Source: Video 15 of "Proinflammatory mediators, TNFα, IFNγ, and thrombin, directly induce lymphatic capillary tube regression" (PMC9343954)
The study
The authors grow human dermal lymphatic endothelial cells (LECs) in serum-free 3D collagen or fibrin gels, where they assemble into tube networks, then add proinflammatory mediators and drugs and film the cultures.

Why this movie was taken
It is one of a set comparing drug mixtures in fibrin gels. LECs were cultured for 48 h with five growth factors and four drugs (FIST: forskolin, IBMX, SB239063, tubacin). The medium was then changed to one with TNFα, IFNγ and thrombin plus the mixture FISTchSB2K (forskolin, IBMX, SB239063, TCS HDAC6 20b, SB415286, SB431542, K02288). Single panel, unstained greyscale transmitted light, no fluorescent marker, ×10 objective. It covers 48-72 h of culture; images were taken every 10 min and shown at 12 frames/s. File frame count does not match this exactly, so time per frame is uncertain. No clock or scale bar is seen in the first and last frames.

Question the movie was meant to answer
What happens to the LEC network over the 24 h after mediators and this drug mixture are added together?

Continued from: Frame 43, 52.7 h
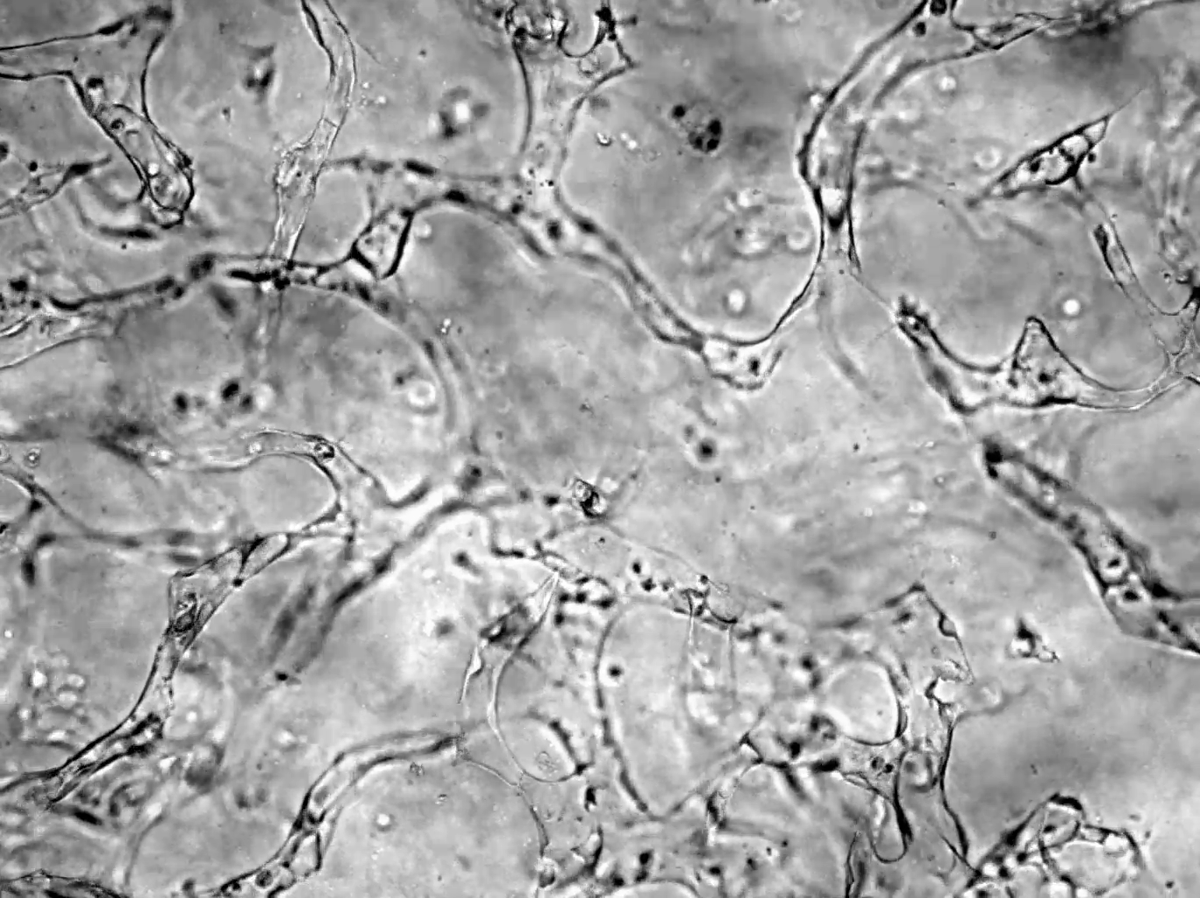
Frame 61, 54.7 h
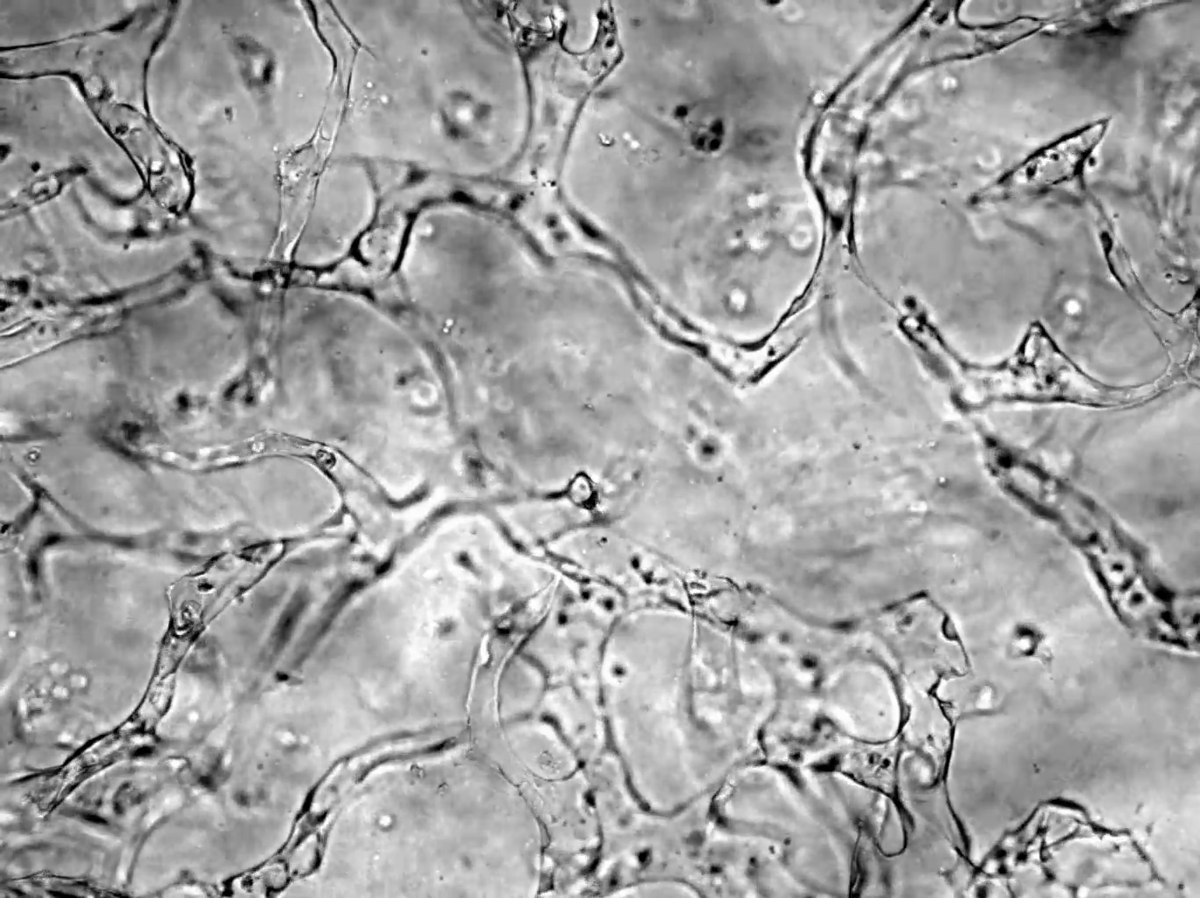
Lymphatic endothelial cells are joining some parts of the network while one tube nearly parts. At the left-hand junction, the tube arriving from the left draws its end into a rounded knob between about 53.0 and 54.0 h, held to the next segment mainly by a fine line along its upper edge. A thin cell link crosses this gap by 54.7 h. Both sides lie slightly out of focus, so a deeper connection is possible, but local contraction against a weak junction would look like this.

Beside the central junction, a cell arm gradually becomes continuous out to the compact cell that had seemed separate. This could be a sprout or the cell pulling itself toward the tube. At the lowest bend of the central tube, the ragged foot merges into a sharply pointed web by about 53.4 h and stays that way. In the lower-central mesh, cell margins become more continuous around larger, smoother gaps. Such joining probably needs working junctions and moderate actomyosin tension.

The upper-right spindle cell loses its large clear inclusions and becomes smoother, and the neck pocket is less distinct. Both weaken the earlier lumen-growth reading, favouring transient vacuoles or folds. A small solitary cell at right rounds up, so isolated cells remain less stable than the tubes.

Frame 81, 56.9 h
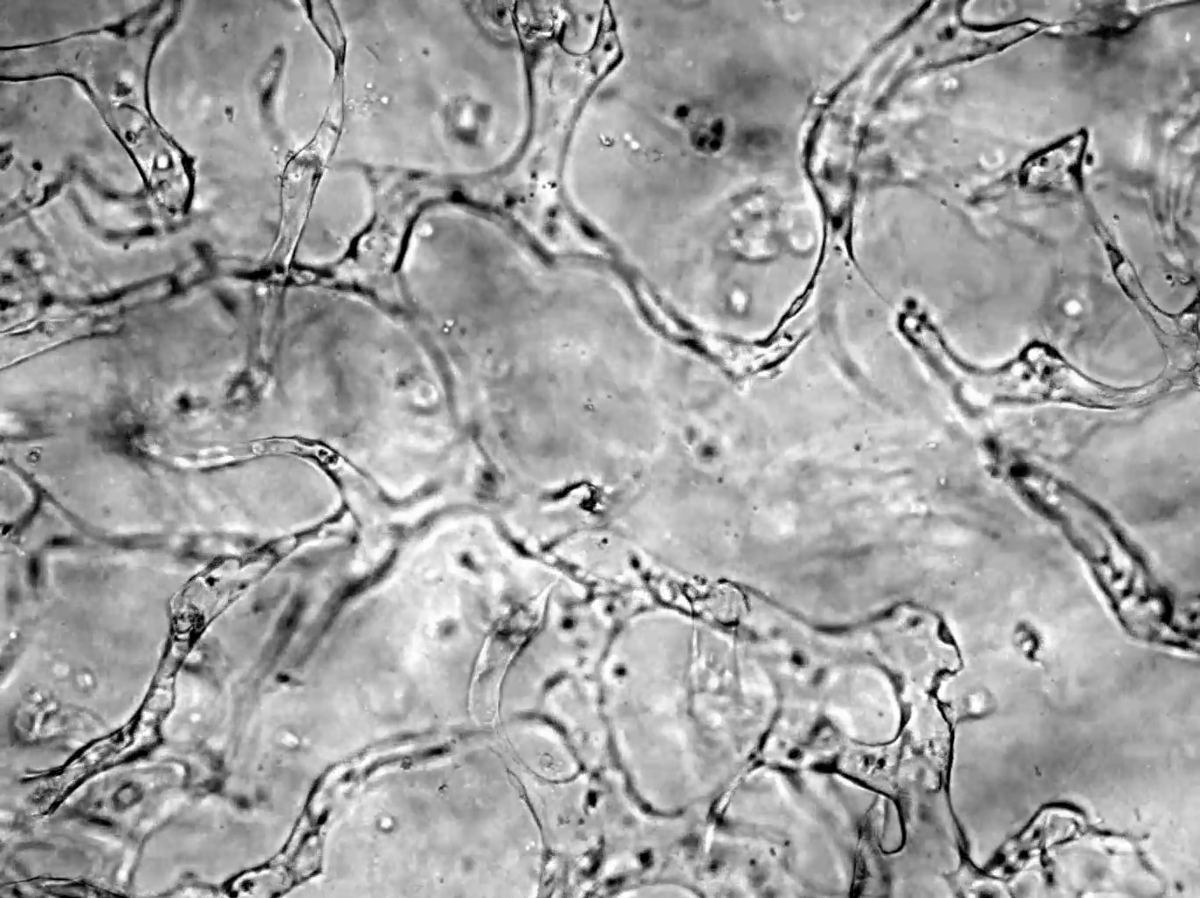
Lymphatic endothelial cells at the network's margins are now pulling in their points and weak links, and two tube ends remain poorly joined although the wider layout holds. At the left-hand junction, the thin link parts again from about 55.3 h, leaving mostly a fine line, and the ends draw closer only by 56.9 h. The gap between the wide right-hand tube and the cells above widens and is clear by 56.9 h. Both junctions lie slightly out of focus, so finer tethers may persist.

The arm reaching the compact cell beside the central junction thins after 55.8 h. By 56.9 h it has a clear gap, leaving a short dark remnant on the cell, so the joining described at 54.7 h was not a stable connection.

The upper-right spindle cell loses its long tapered end, mostly after 56.1 h, and gathers into a triangle where it meets the strand below, as if that anchorage holds while its free end lets go. Peaks on the right-hand web and the lower-right sheet become rounded, and the central tube's pointed foot blunts.

Contraction probably outpaces protrusion at these poorly anchored places, yet most tubes keep their walls. The response is still not uniform: one solitary upper-left cell becomes a clearer, elongated spindle.

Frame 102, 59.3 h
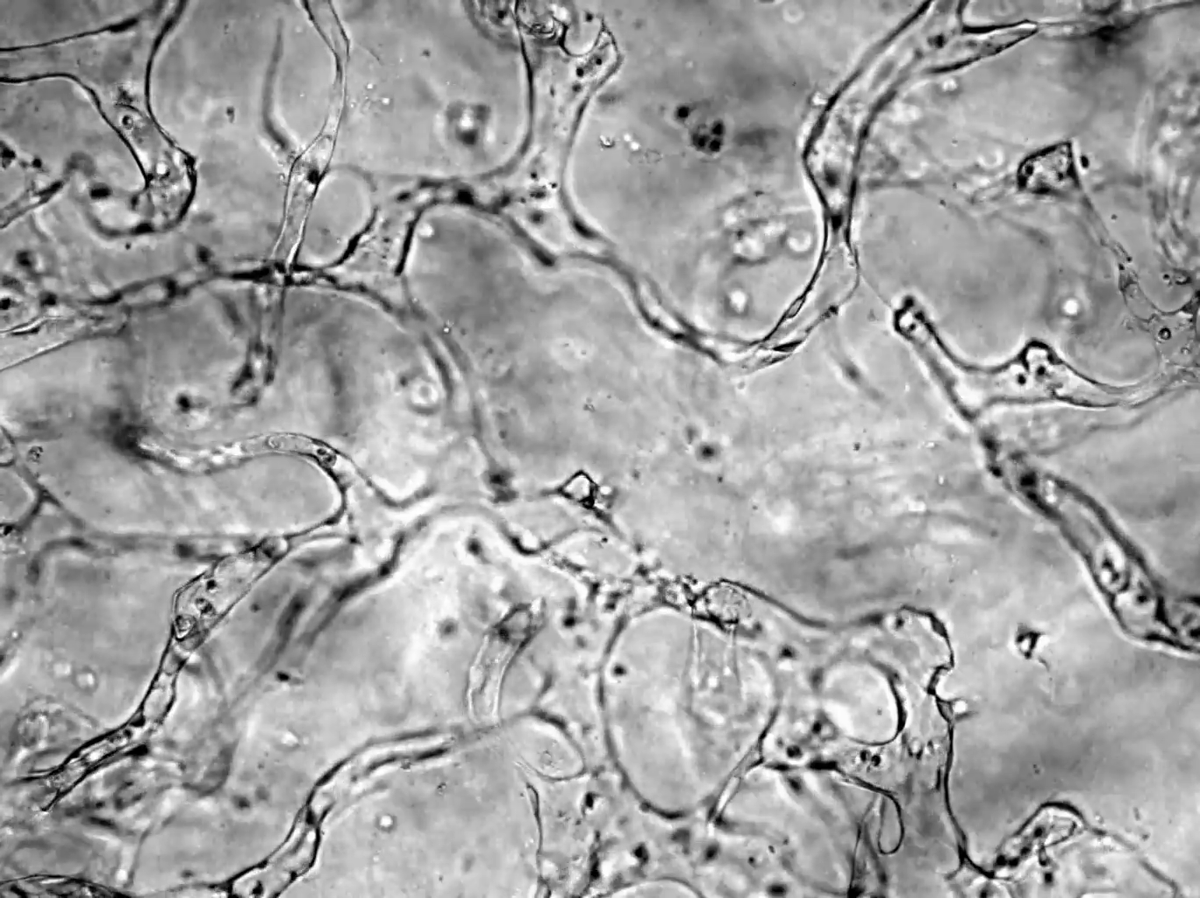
Lymphatic endothelial cells are making new contacts again, over eleven hours after the mediators were added, so the latest pull-back was reversible. The clearest repair is at the left-hand junction, where the parted tube draws back to its neighbour from about 57.5 h and forms a continuous tapered wall by 59.3 h. The foot of the right-hand cells also lengthens toward the wide right-hand tube and now almost touches its tip. Renewed protrusion followed by junction formation would explain both.

The compact cell beside the central junction regains a faint strand toward it and, from about 58.0 h, shows another toward the lower-central mesh, pulling into a diamond as if under tension from both sides. A depth shift may have hidden a tether.

The solitary upper-left spindle cell steadily lengthens into a thin arc whose lower end now appears to meet the neighbouring tube. Such a long, slender shape probably relies on stable microtubules, which HDAC6 inhibition may favour. A thin web also spreads beside the upper-right tube's neck.

Contraction persists elsewhere: the upper-right spindle cell shrinks to a block, its lower strand fading, the lower-central sprout loses its point, and the upward arm of the upper central fork narrows.

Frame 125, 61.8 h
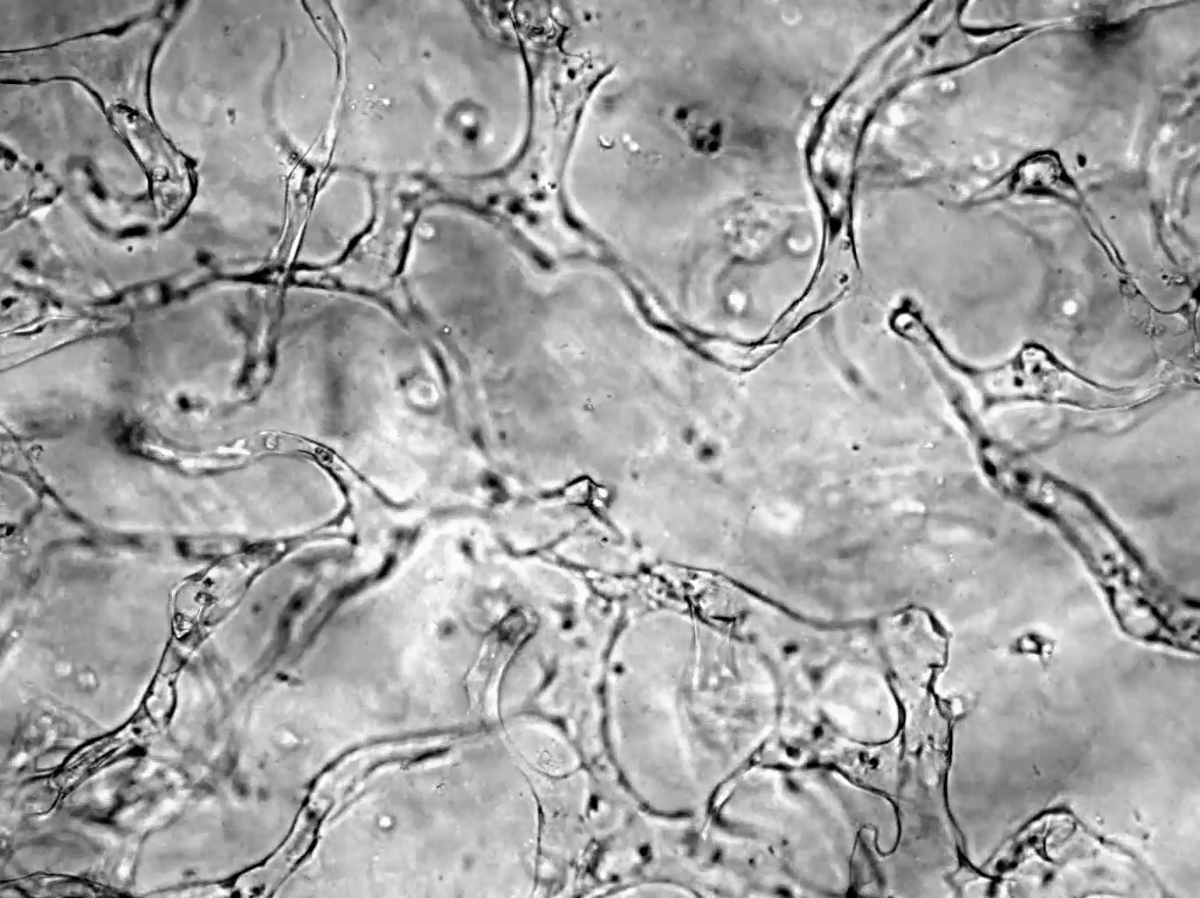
Lymphatic endothelial cells now rejoin one main tube and strengthen several weak links, almost fourteen hours after the mediators were added. Between about 59.3 and 59.7 h the foot of the right-hand cells meets the tip of the wide right-hand tube, and their outer wall runs on as one line afterwards. This repairs the connection that parted soon after mediator addition, although a continuous wall does not prove a shared lumen.

The compact cell beside the central junction thickens its arm to that junction and keeps its strand to the lower-central mesh. There, the upper cell margin gradually extends toward this strand as one smooth, taut edge. This suggests working adhesions carrying tension along shared margins. The upper-right cell changes from a block to a rounded arch, and its lower strand becomes a stout link toward the right-hand cells, so the fading noted at 59.3 h was reversible or partly focus.

One branch is lost: the upward arm of the upper central fork pinches to a thread by about 60.6 h and is gone by 61.5 h, opening the small U-shaped gap it had bounded. The web beside the upper-right neck keeps its outline but its edge becomes faint, and the fine strand to the finger-like process almost disappears. The upper-left spindle's arc also fades, possibly through focus.

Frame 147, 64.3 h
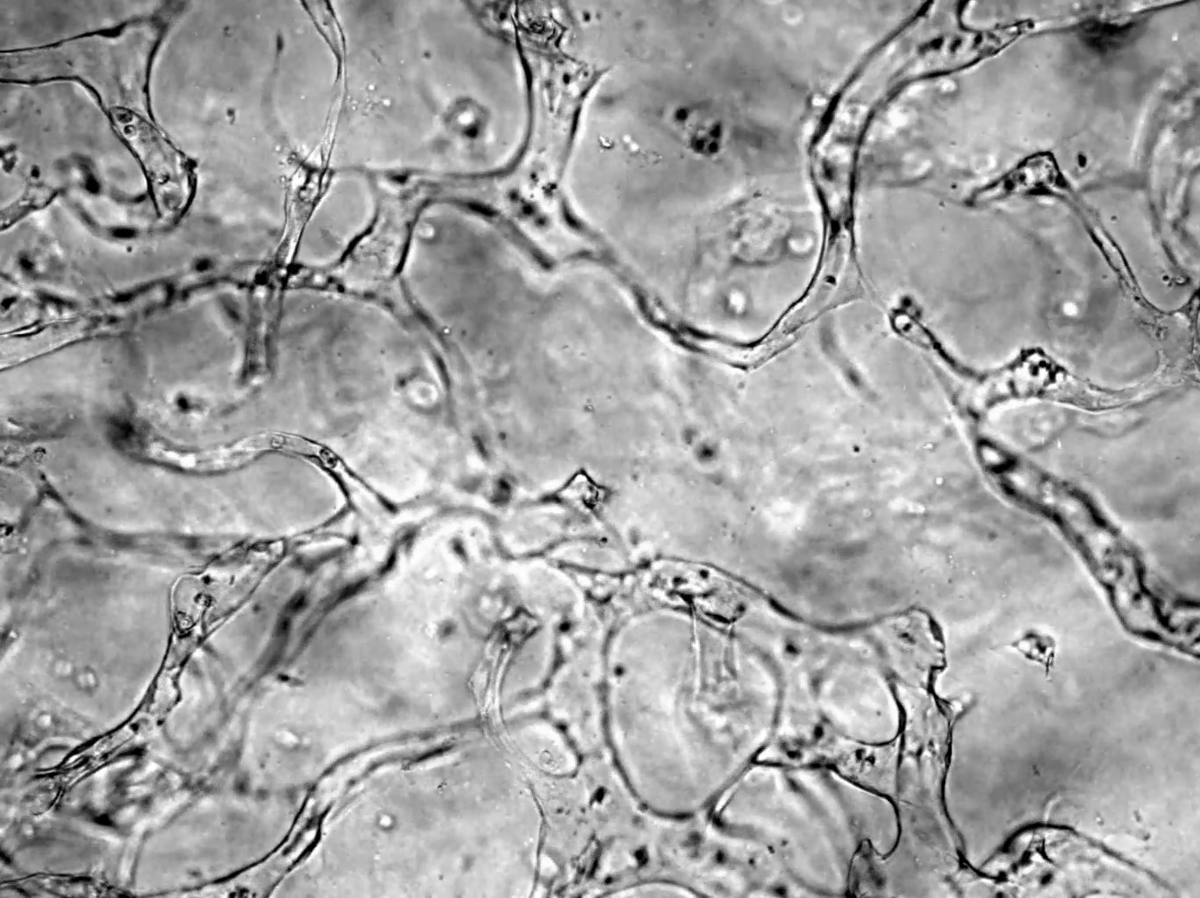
Lymphatic endothelial cells are re-forming contacts and smoothing shared margins, so the network is still remodelling rather than collapsing more than sixteen hours after the mediators were added. The neck of the upper-right tube again spreads a pointed web from about 62.6 h, and by 64.3 h a fine strand reaches the finger-like process. That gap may be bridged by a new protrusion or by an older tether returning to view.

The upper-right arched cell holds its link to the right-hand cells, which now shows two clearer walls and a wider foot. In the lower-central mesh, a ragged spur gives way to a more continuous margin, as expected of spreading cells held by junctions and moderate tension.

The compact cell draws upward into a point while its strand to the mesh becomes faint, so that link remains weak. Dark and clear inclusions stand out in the upper-left horizontal tube and the right-hand tube's shoulder cell. They could be vacuoles, from membrane uptake or stress, but a depth shift may exaggerate them.

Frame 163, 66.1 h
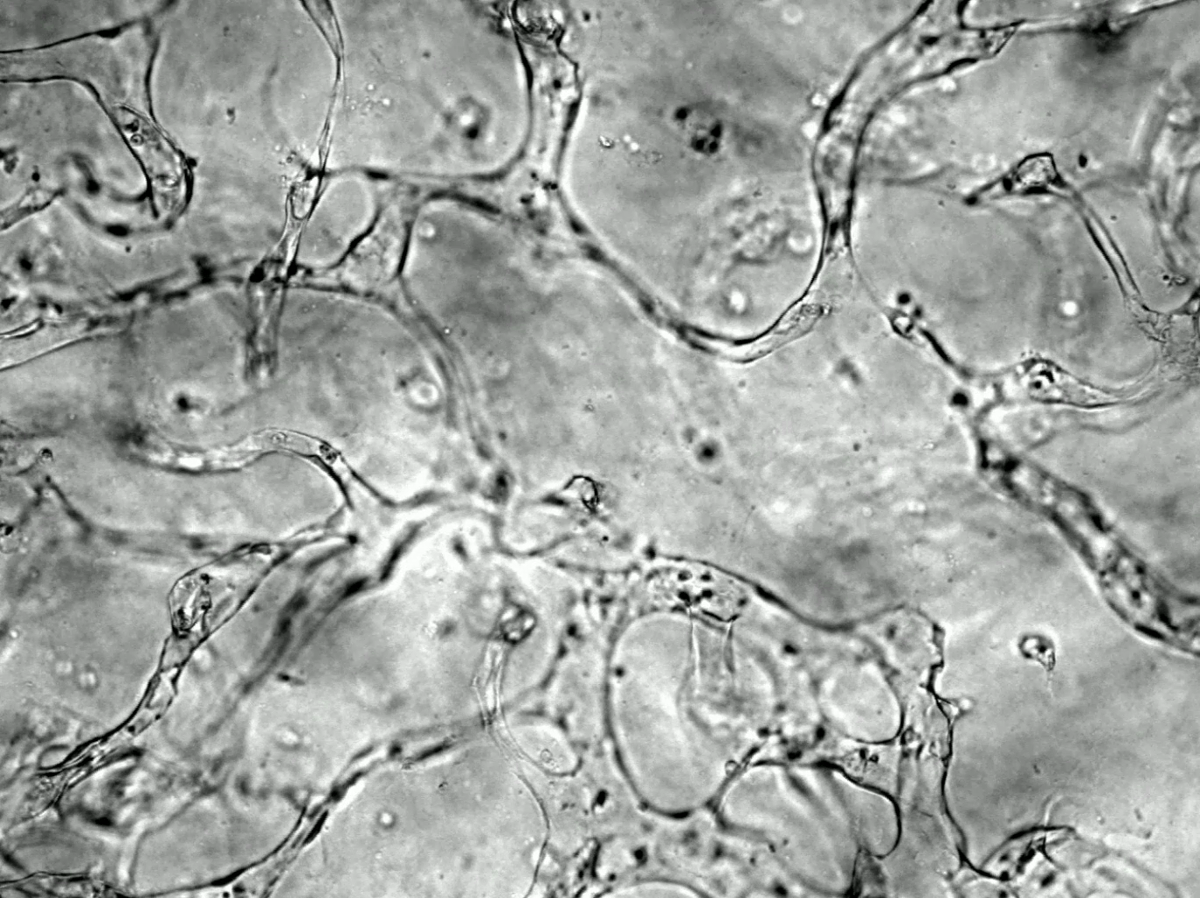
Lymphatic endothelial cells are drawing in loose edges again and slimming some tubes, yet the main network remains in place about eighteen hours after the mediators were added. The tube above the upper central junction loses its side spur and narrows, the angular corner below that junction straightens, and the compact cell's peak rounds off. Contraction probably exceeds protrusion at these margins while tube junctions and fibrin grip still hold.

The long process hanging free below the upper-right neck, attached there at 48.0 h, also pulls in: it separates from the web above by about 65.1 h and is short and kinked by 66.1 h. It lies out of the focal plane, but the shortening continues while neighbouring edges stay sharp. The web at the neck withdraws too, but its fine strand still reaches the finger-like process, so that tether survives without yet becoming a broad bridge. Within the tube below, rounded bodies appear by 64.9 h, move toward the bend and flatten into one granular patch by 66.1 h. They could be vacuoles, nuclei, or a cell moving along the wall; division is not established.

The right rim of the large gap in the lower-central mesh becomes ragged and faint from about 65.2 h, suggesting local thinning, though focus may contribute.

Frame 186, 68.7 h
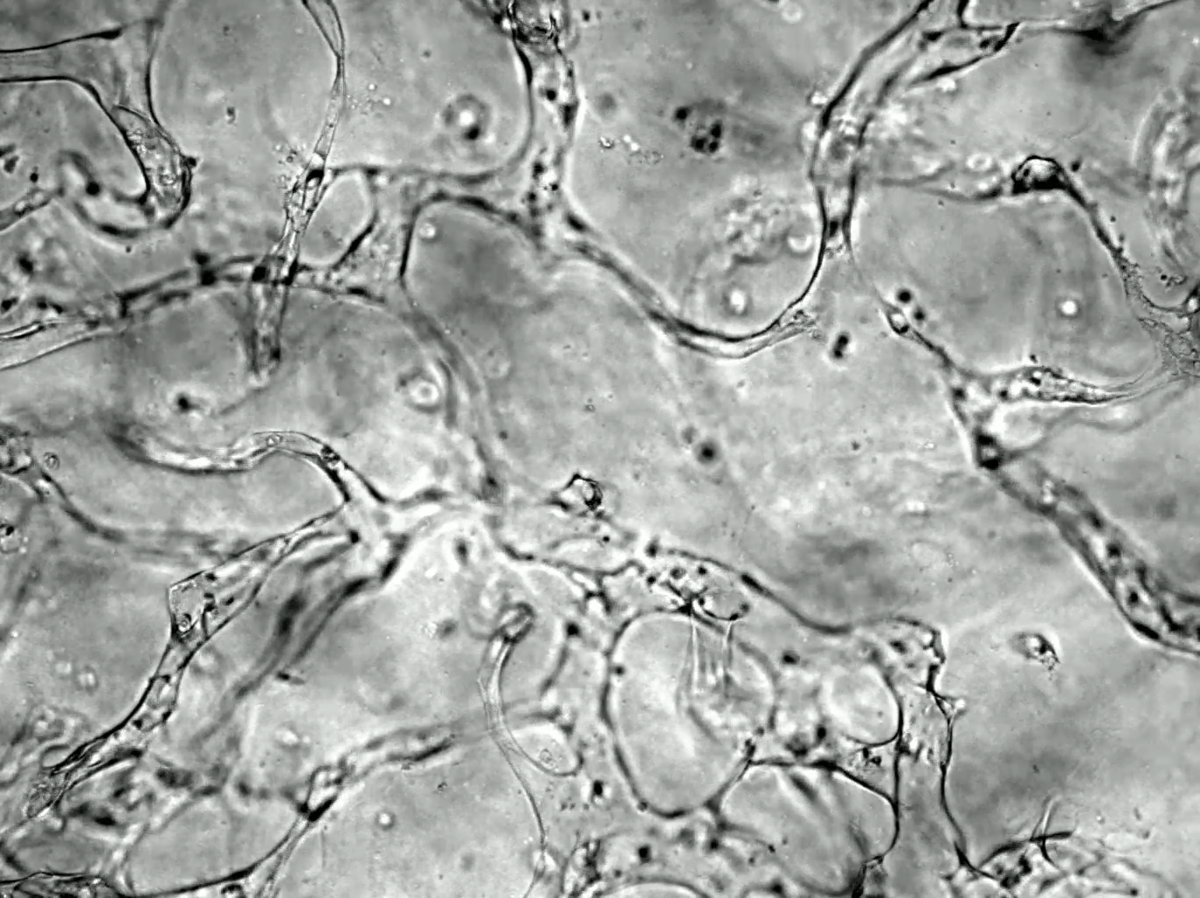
Lymphatic endothelial cells are retracting more strongly on the right, although the main network stays connected more than twenty hours after the mediators were added. The upper-right arched cell condenses into a dark, compact body from about 67.4 h and withdraws the pointed process on its free side. By 68.2 h its two-walled link has collapsed into one thin, beaded strand, so any lumen there has probably closed. Contraction or early degeneration could cause this, but the strand still holds, and nothing here proves death.

The process hanging below the upper-right neck condenses into one compact body by 67.4 h and becomes two small dark bodies by 68.2 h. Fragmentation after retraction or a cell division could both do this, and the blur prevents a choice. The granular patch nearby shrinks to a small remnant.

The strand from the neck to the finger-like process persists, and the process narrows toward it, so this tether still carries tension although it is not yet a bridge.

Other changes are milder. In the lower right, a pale spike beyond the sheet gains a second fine arm while the arc beneath it remains. The shoulder cell loses its large inclusions and tapers, fitting transient vacuoles, while the lower-left bulge turns angular. The lower-central gap shows a clearer right rim again, so its apparent thinning was reversible or partly focus.

